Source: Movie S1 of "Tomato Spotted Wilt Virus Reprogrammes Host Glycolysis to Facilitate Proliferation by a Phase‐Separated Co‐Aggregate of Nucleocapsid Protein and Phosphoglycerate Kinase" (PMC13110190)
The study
The authors examine how the nucleocapsid protein (N) of tomato spotted wilt virus and the glycolytic enzyme phosphoglycerate kinase (NbPGK) of the plant Nicotiana benthamiana relate to each other. N was already known to form mobile inclusion bodies in the cytoplasm that travel along actin filaments.

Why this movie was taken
It belongs to the basic description of the N and NbPGK pair in living leaf cells. Leaves were infiltrated with Agrobacterium carrying wild-type N fused to one half of YFP and NbPGK fused to the other half (bimolecular fluorescence complementation). Signal, shown in green, appears only where the two halves come together. No virus infection or drug treatment is described for this movie. It is a single-panel confocal time-lapse, 48 h after infiltration. The printed clock runs from 0 to 7 min 12 s over 233 frames, about 1.9 s apart if evenly spaced. Scale bar 20 µm.

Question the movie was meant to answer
Where is the fluorescent signal in the cells, and how do any bright bodies behave over several minutes, in position, shape, size and number?

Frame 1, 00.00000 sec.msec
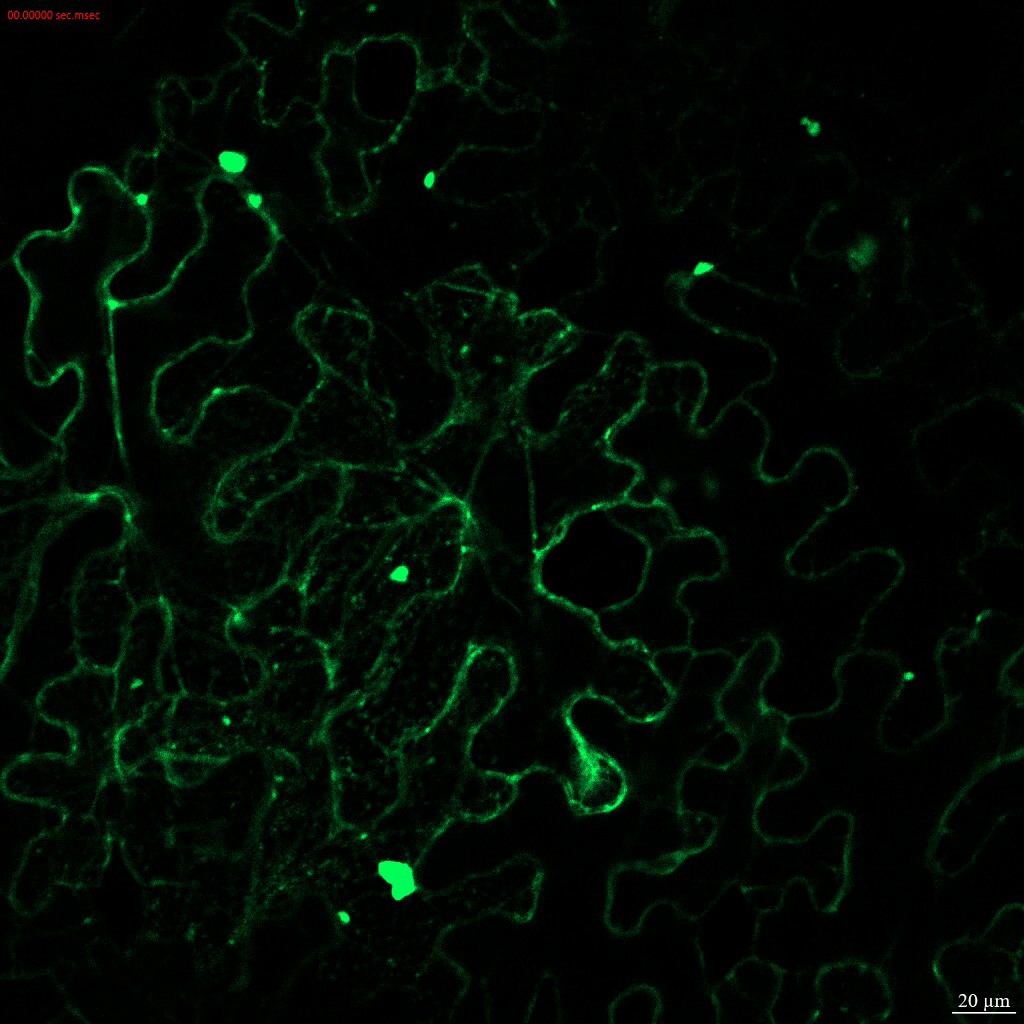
The cells are leaf epidermal pavement cells, jigsaw-shaped and each nearly filled by a vacuole that presses the cytoplasm into a thin layer along the wall, with strands crossing the interior. In such cells, myosins moving along actin normally drive cytoplasmic streaming, and N inclusions are known to travel on actin. PGK is an ATP-producing glycolytic enzyme; N is the viral RNA-binding protein that coats the genome. Here, with no infection described, YFP forms only where N and NbPGK bring their halves together. The reconstituted YFP is generally stable, so the signal can also mark where joined complexes have gone or accumulated.

At the start, the complexes occupy two pools. A weaker one follows the peripheral cytoplasm and strands, with fine puncta where the optical section grazes the cortex. The other is concentrated in compact bodies, from about 3 µm to a saturated, angular one around 12 µm, mostly lying against the cytoplasmic layer. These are probably N inclusions containing NbPGK, although without a nuclear marker a nuclear location for the largest cannot be excluded. Signal differs greatly between cells, probably from uneven transient expression and focal depth. One frame cannot show movement; the next ones will test whether the bodies travel, merge or stay anchored.

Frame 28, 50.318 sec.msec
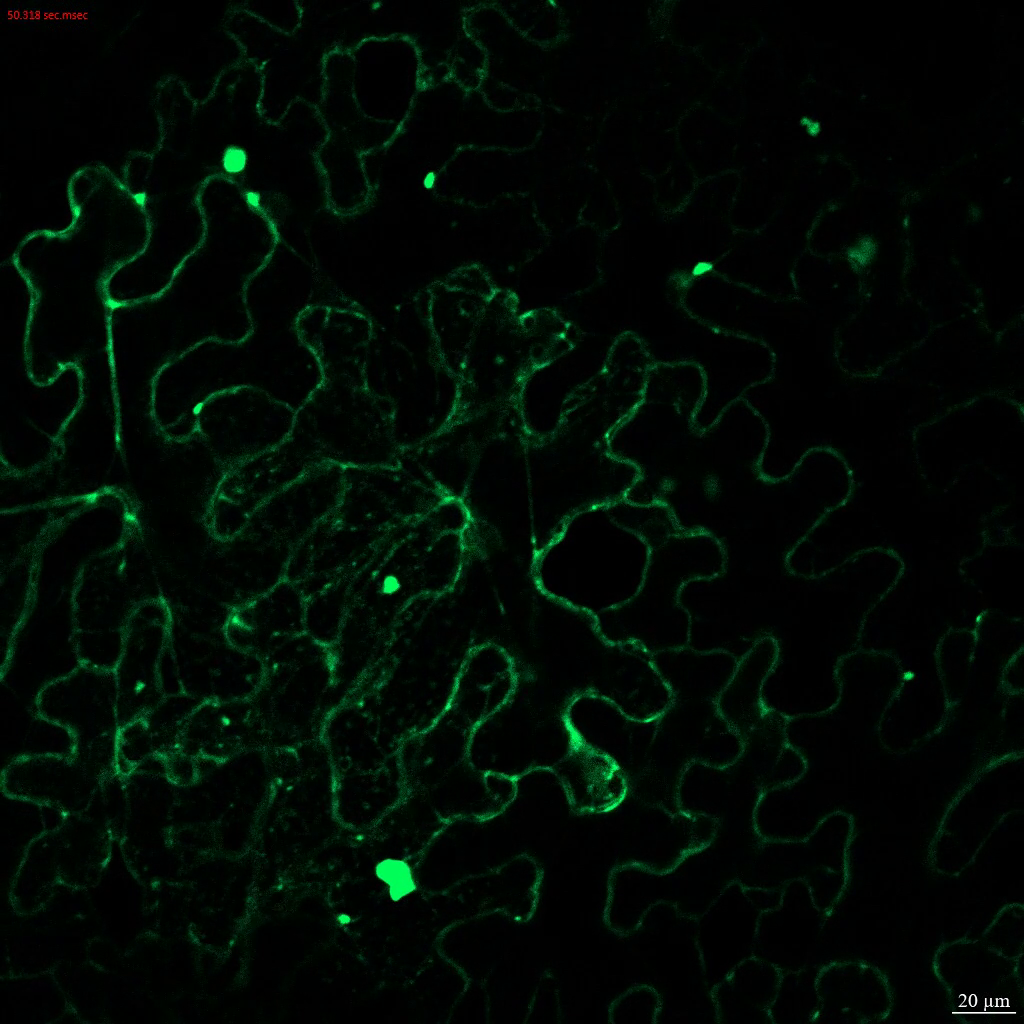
The cells keep their cytoplasm moving, but only some inclusions travel with it. In a central cell, a body about 5 µm across barely shifts for roughly 40 s, then moves about 3 µm in the last 10 s or so, keeping its compact form. A smaller body travels several micrometres along the peripheral cytoplasm of a neighbouring lobe, also mostly late, and brightens, perhaps as it enters the focal plane. Such stop-and-go motion fits intermittent myosin-driven transport on actin, though neither is labelled and drag from streaming cytoplasm could do the same.

Meanwhile the largest inclusion and several small ones stay nearly in place while strands and cytoplasmic sheets rearrange elsewhere, so size alone does not set mobility; local tethering or weak streaming in those cells probably does. The large body near the leftmost cells goes from elongated to rounder in outline, by rotation or deformation. No bodies visibly merge or divide.

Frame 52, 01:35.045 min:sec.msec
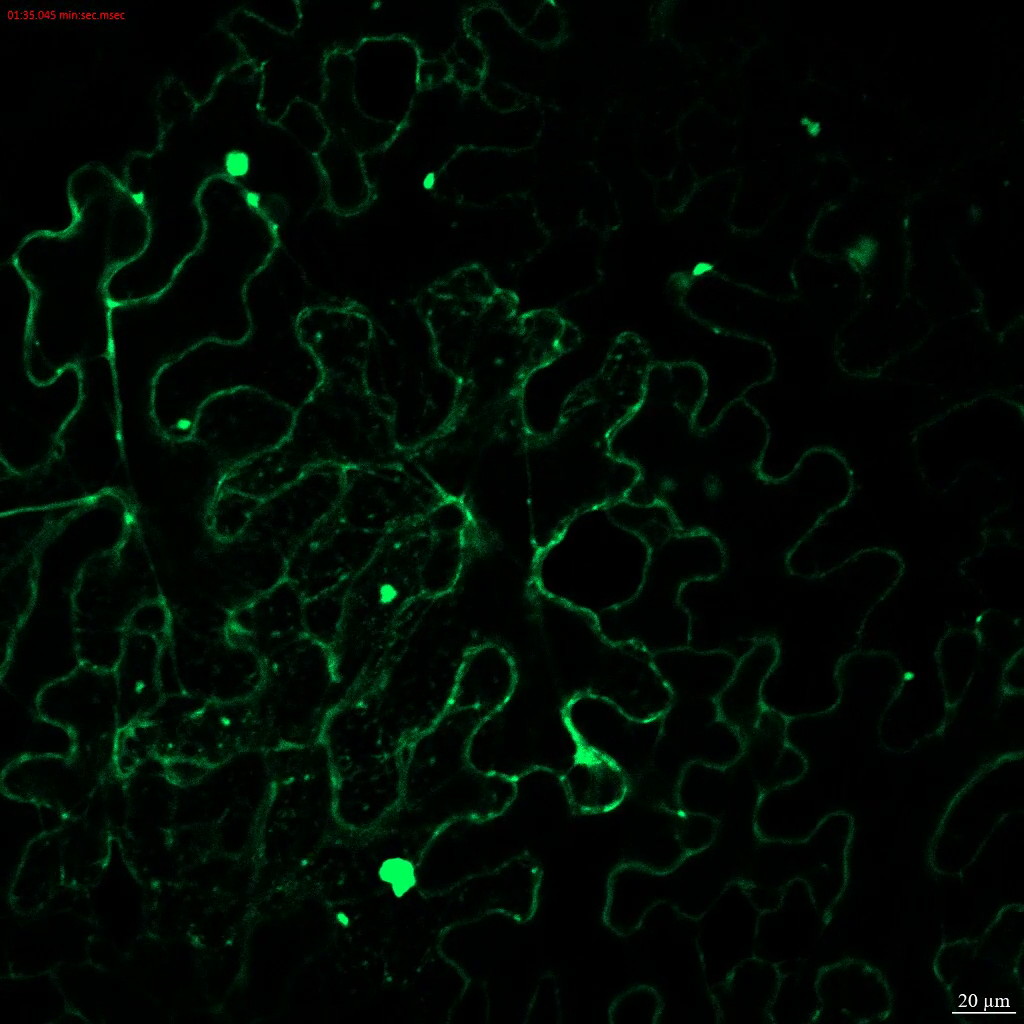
The inclusions keep starting and stopping independently, which argues against a whole-field shift. The small body in the neighbouring lobe covers about 4.5 µm in the first 7 s or so, peaking just under 1 µm/s, and leaves the peripheral layer for a fine strand that crosses the lobe tip, where it stalls. The central body waits about 20 s, then creeps only 2 to 3 µm. Brief myosin-driven runs along actin would fit the small body; slow drag by surrounding cytoplasm could account for the central one.

Cytoplasm is redistributing too: in the brightest lobe, a diffuse sheet with folds gathers within roughly 20 s into a compact wedge at one side of the lobe, leaving a darker vacuolar space, and then holds. This is probably soluble or loosely held complex pooling with cytoplasm, not a new inclusion, though a change in focal depth could contribute.

The largest inclusion hardly travels but goes from angular to rounder with one blunt point, and the area it fills in the optical section falls by about a tenth. It is therefore turning, deforming or shifting in depth while in place. No fusion or division is visible.

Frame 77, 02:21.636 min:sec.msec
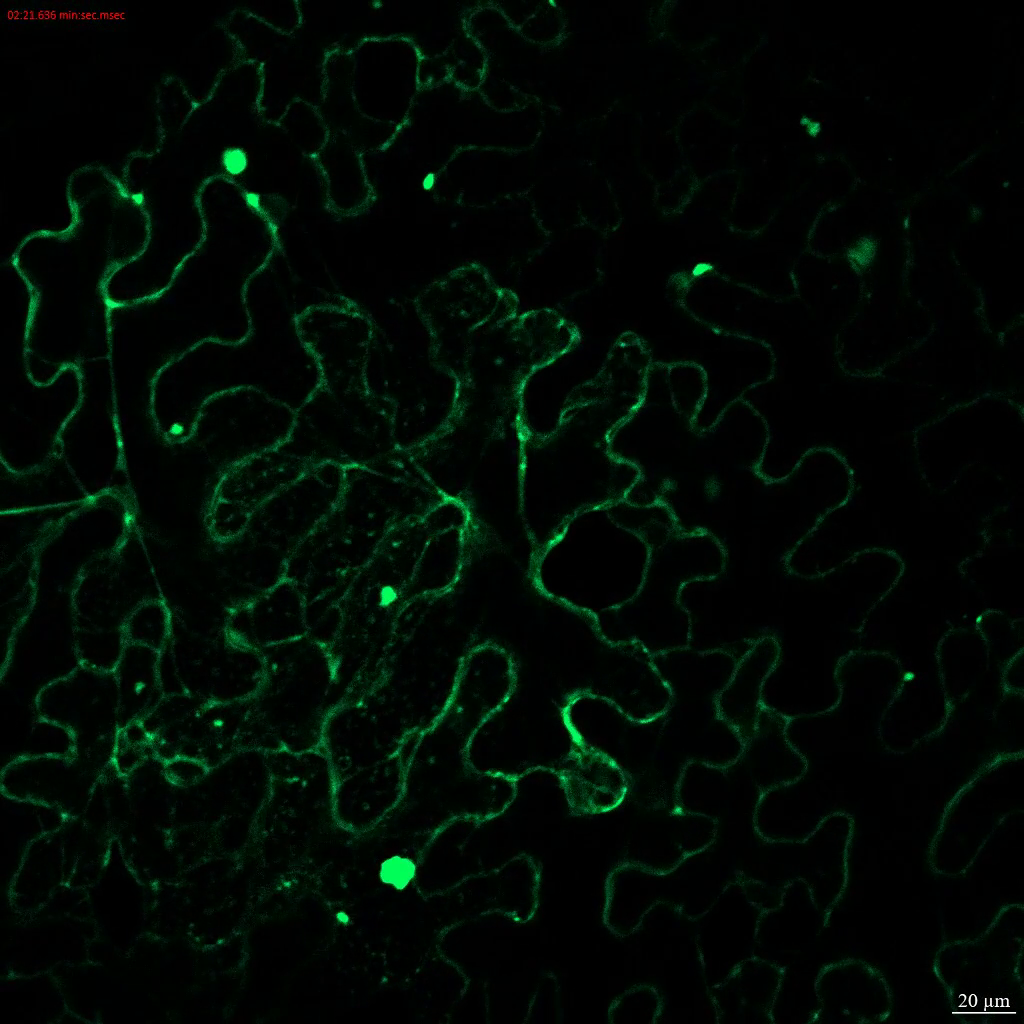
Bulk cytoplasm is now moving more than the inclusions. At the junction beside the large rounded vacuolar space near the centre, cytoplasm first swells for about 15 s, then the adjoining thin strand thickens progressively away from it, ending bright and beaded tens of micrometres along. A packet of complex-rich cytoplasm has probably streamed into the strand, likely driven by actin and myosin, although sideways movement of the strand into focus could add brightness.

In the brightest lobe, the wedge holds for roughly 20 s and then opens back into a thin folded sheet. This reversal supports reading it as pooled cytoplasm rather than a stable inclusion.

The inclusions keep their identity through this. The central body stays within about 1 µm, and the small body in the neighbouring lobe creeps only about 3 µm. The largest loses its blunt point and becomes rounder with a knobbly edge, so turning or deformation both remain possible. No bodies visibly fuse or divide.

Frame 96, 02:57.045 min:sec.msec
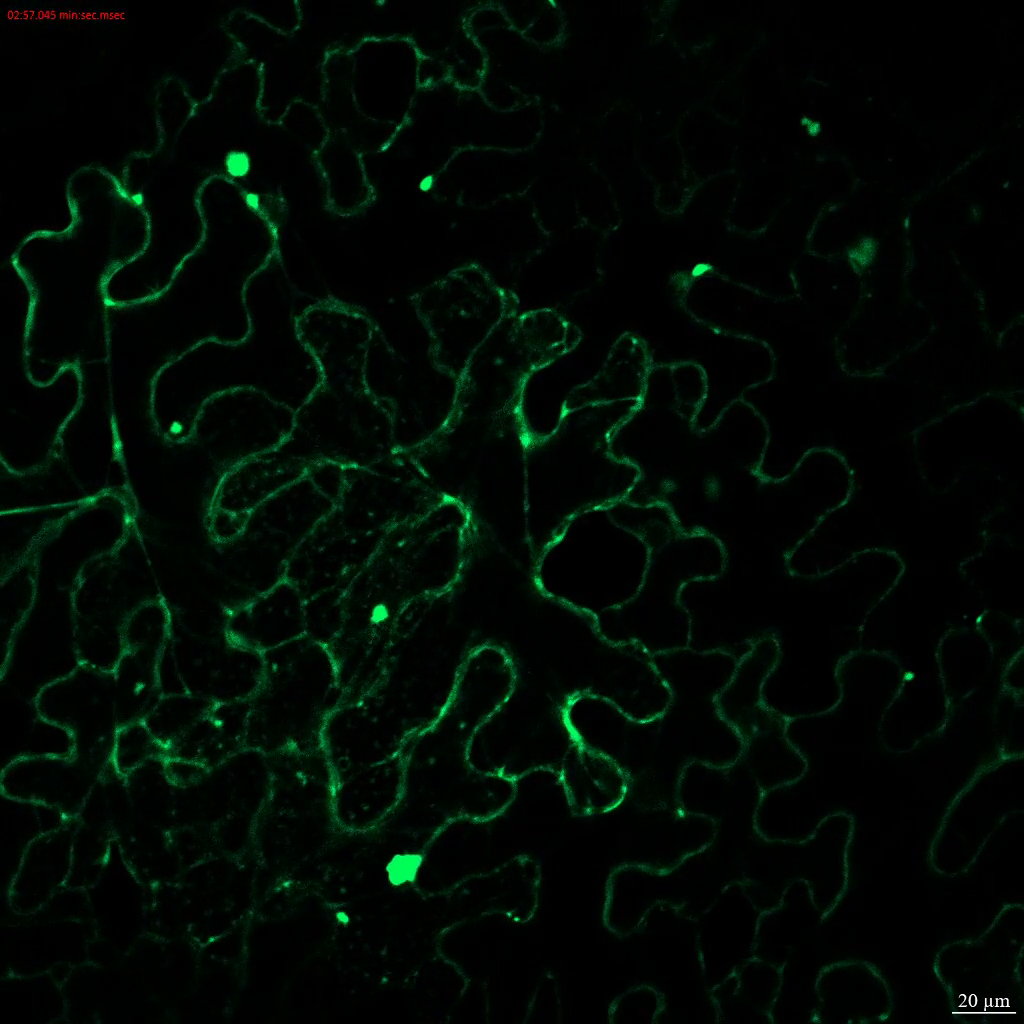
The packet of complex-rich cytoplasm does not pass straight through the strand: it turns back before it arrives. During the first 13 s or so the bright, beaded stretch slides about 10 µm back toward the rounded vacuolar space at roughly 0.7 µm/s, then reverses again and reaches the far anchorage about 15 s later, leaving the strand thin. Travel both ways along a strand that stays in place shows transport rather than the strand drifting into focus. It probably reflects actin cables of opposite polarity in one strand, or a change in the balance of pulling at its two ends; neither is labelled.

In the adjacent lobe, the diffuse folded sheet gives way late in the interval to a distinct cytoplasmic strand, and the sheet in the brightest lobe thins to a few strands around clear vacuolar space. Both probably reflect actin-dependent remodelling of the cytoplasm.

The central inclusion waits about 11 s, then moves roughly 6 µm in the remaining 24 s. Its compact form and steady pace, about 0.25 µm/s, fit slow cytoplasmic drag or myosin pulling against resistance. The largest inclusion shifts about 2 µm toward the neighbouring peripheral cytoplasm and becomes angular again, so its earlier rounding was not progressive; it may be a fairly rigid body turning, though deformation remains possible. No inclusions visibly fuse or divide.

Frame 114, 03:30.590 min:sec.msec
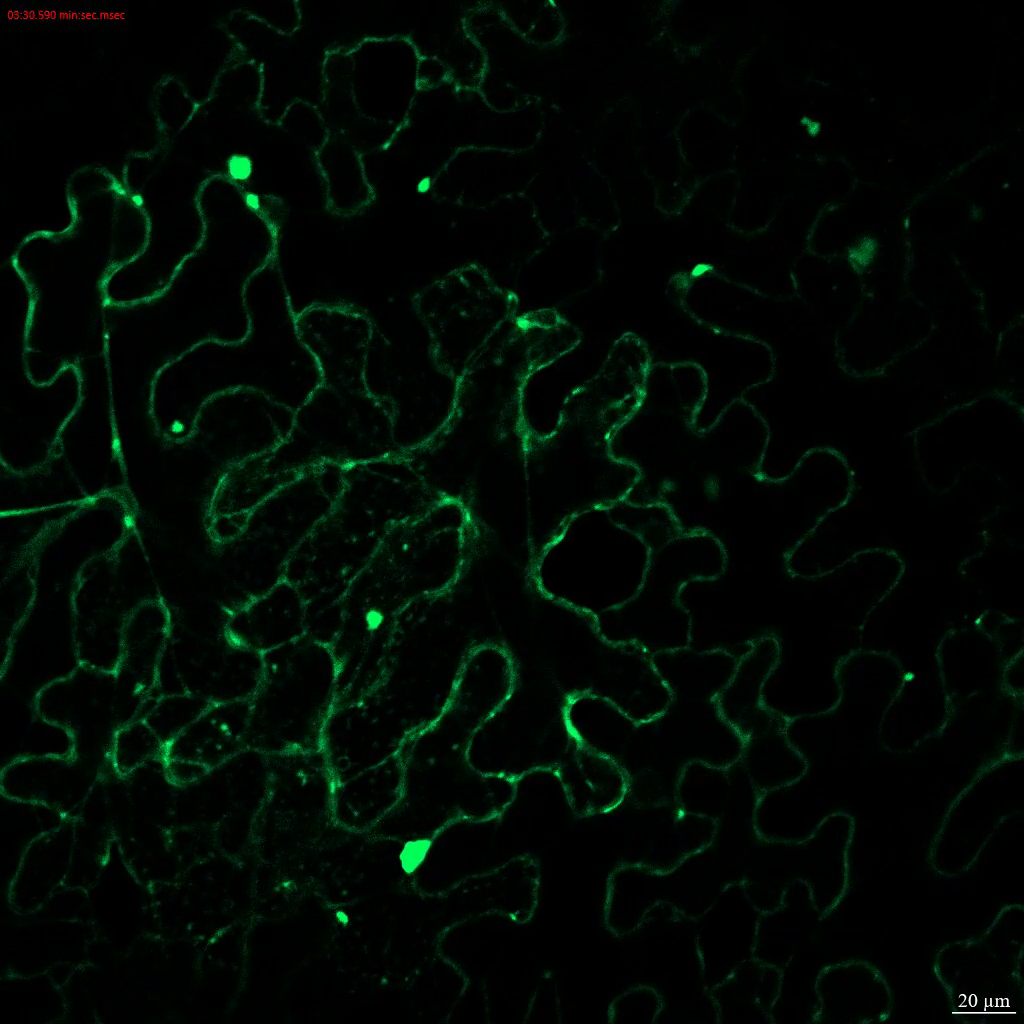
The largest inclusion now travels, so it is not permanently anchored. After little movement for the first 10 s or so, it slides about 5 µm along the peripheral cytoplasm and slows near the end. It draws out to a point where the layer continues and its face follows the curve of the layer, which suggests it is being pulled or carried along it. The area it fills in the section has also fallen by about a third since 0:50, while the central inclusion keeps its size, so it is tilting, changing depth or being moulded against the layer rather than bleaching. A moving nucleus is still not excluded. The central inclusion only creeps about 2 to 3 µm, and most other bodies move 1 µm or less, so transport is still set locally.

Some of the streamed complex moves on from the far anchorage of the strand described earlier. A bright stretch runs nearly 20 µm along the curved peripheral layer at roughly 0.7 µm/s, then dims. At the far side of that lobe, complex gathers in place late in the interval as a cytoplasmic strand collapses onto it; no continuous track shows that it came from the same packet. In the adjacent lobe, the new strand has dispersed into a diffuse sheet again, so this remodelling is reversible. No inclusions visibly fuse or divide.

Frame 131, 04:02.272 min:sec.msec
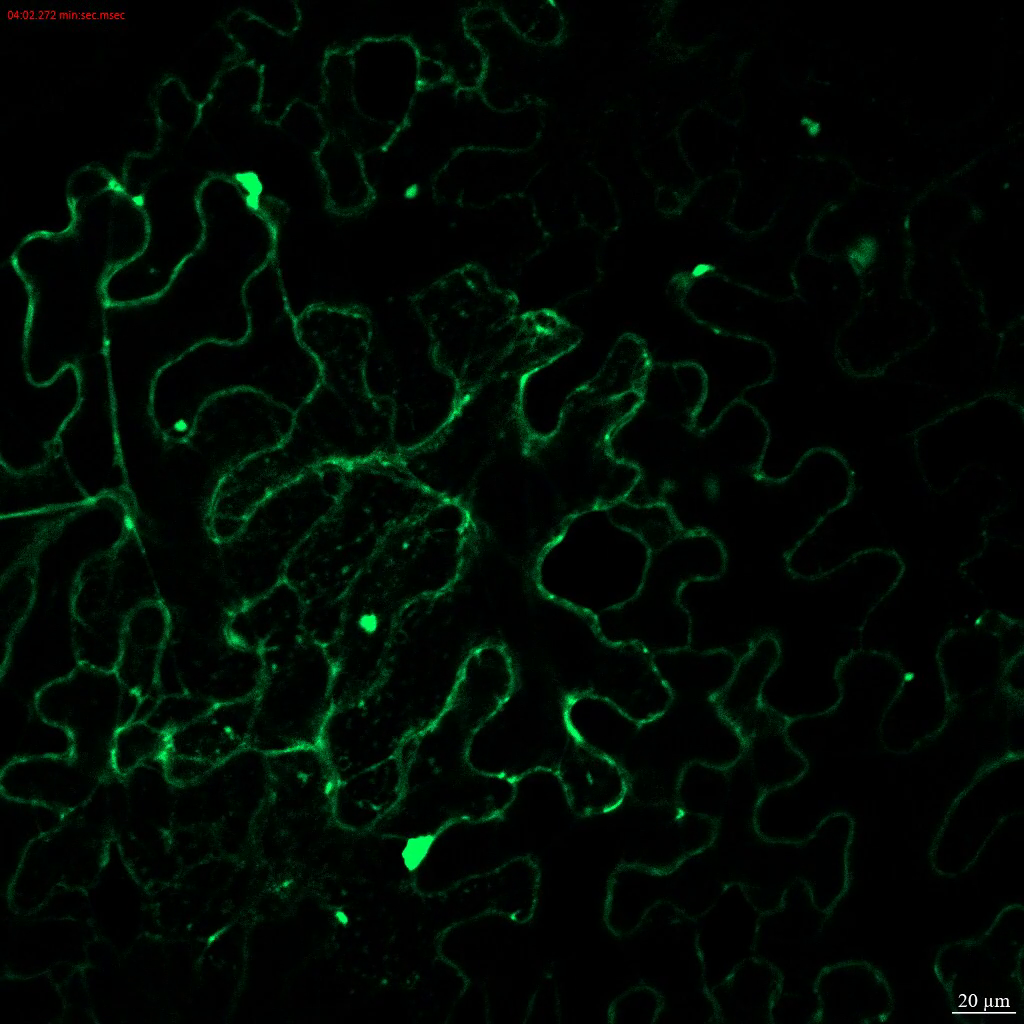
Two inclusions now come into contact, the first such meeting in the movie. Near the leftmost cells, the larger body, about 7 µm across, shifts only slightly for roughly 15 s, then becomes elongated toward a stationary neighbour of about 4 µm. It closes most of the gap in the last 10 s or so, and the pair ends as one continuous, uneven outline. Only the larger body moves, and it stretches to nearly 9 µm long before touching, which fits local pulling along actin or cytoplasmic drag on a soft body. This could be the start of fusion, but saturated signal could hide a boundary, and simple docking or overlap in depth would look alike. Mixed contents, rounding or later separation would distinguish them.

The largest inclusion has nearly stopped against its peripheral cytoplasm, still tapered, while an isolated inclusion near the pair starts to travel, covering about 4 to 5 µm and dimming as it probably leaves focus. Meanwhile, the thin strand beside the rounded vacuolar space fades from view by mid-interval, probably by retraction or by leaving focus, and the bright pool in the lobe beyond it spreads into folded cytoplasm.

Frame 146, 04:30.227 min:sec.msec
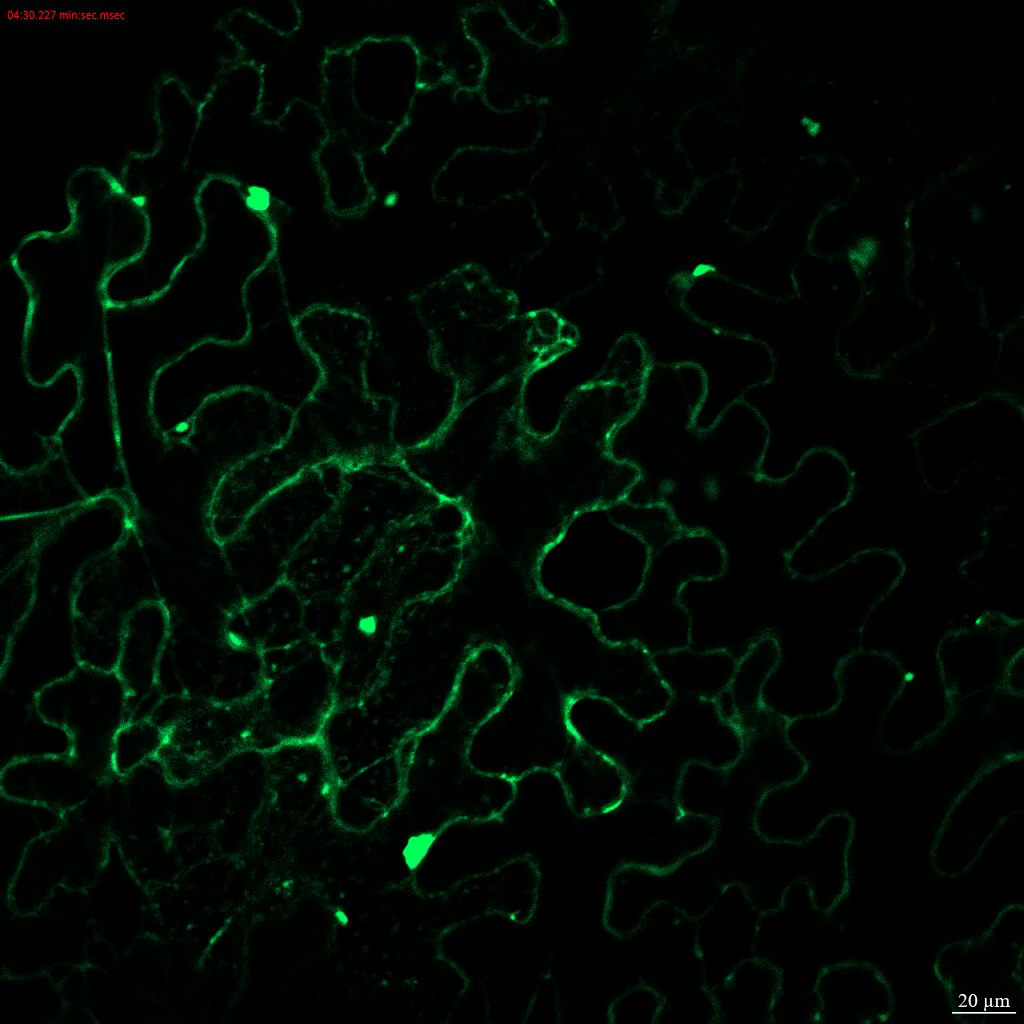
The two touching inclusions now round up together, which strengthens the case for fusion. Their uneven outline, about 12 µm long at contact, shortens over roughly 20 s to a compact body about 8 µm across, keeping a notch on the side facing the peripheral layer. The joint area in the section falls from about 47 to 39 µm², as expected if the smaller body's material is drawn into a thicker whole. Rounding like this suggests the N-NbPGK bodies are deformable and perhaps liquid-like, with surface tension pulling the pair together. The saturated signal hides any internal boundary, however, so tight docking, or one body rolling over the other in depth, remains possible.

A further inclusion is becoming distinct in a lobe about 40 µm from the central one. A diffuse crescent of complex in the peripheral cytoplasm, brightening there since about 2:45, tightens into a bright core. Condensation out of the pooled complex would look like this, as would a body rising into focus.

Nearby the fused pair, an isolated inclusion glides some 6 to 7 µm, at about 0.4 µm/s at first and then more slowly. The largest inclusion and the central one stay within about 1 µm. Streamed cytoplasm keeps moving: a bright packet beside the central junction creeps about 10 µm toward it, then disperses, and the folded cytoplasm of the adjacent lobe resolves into a mesh of strands.

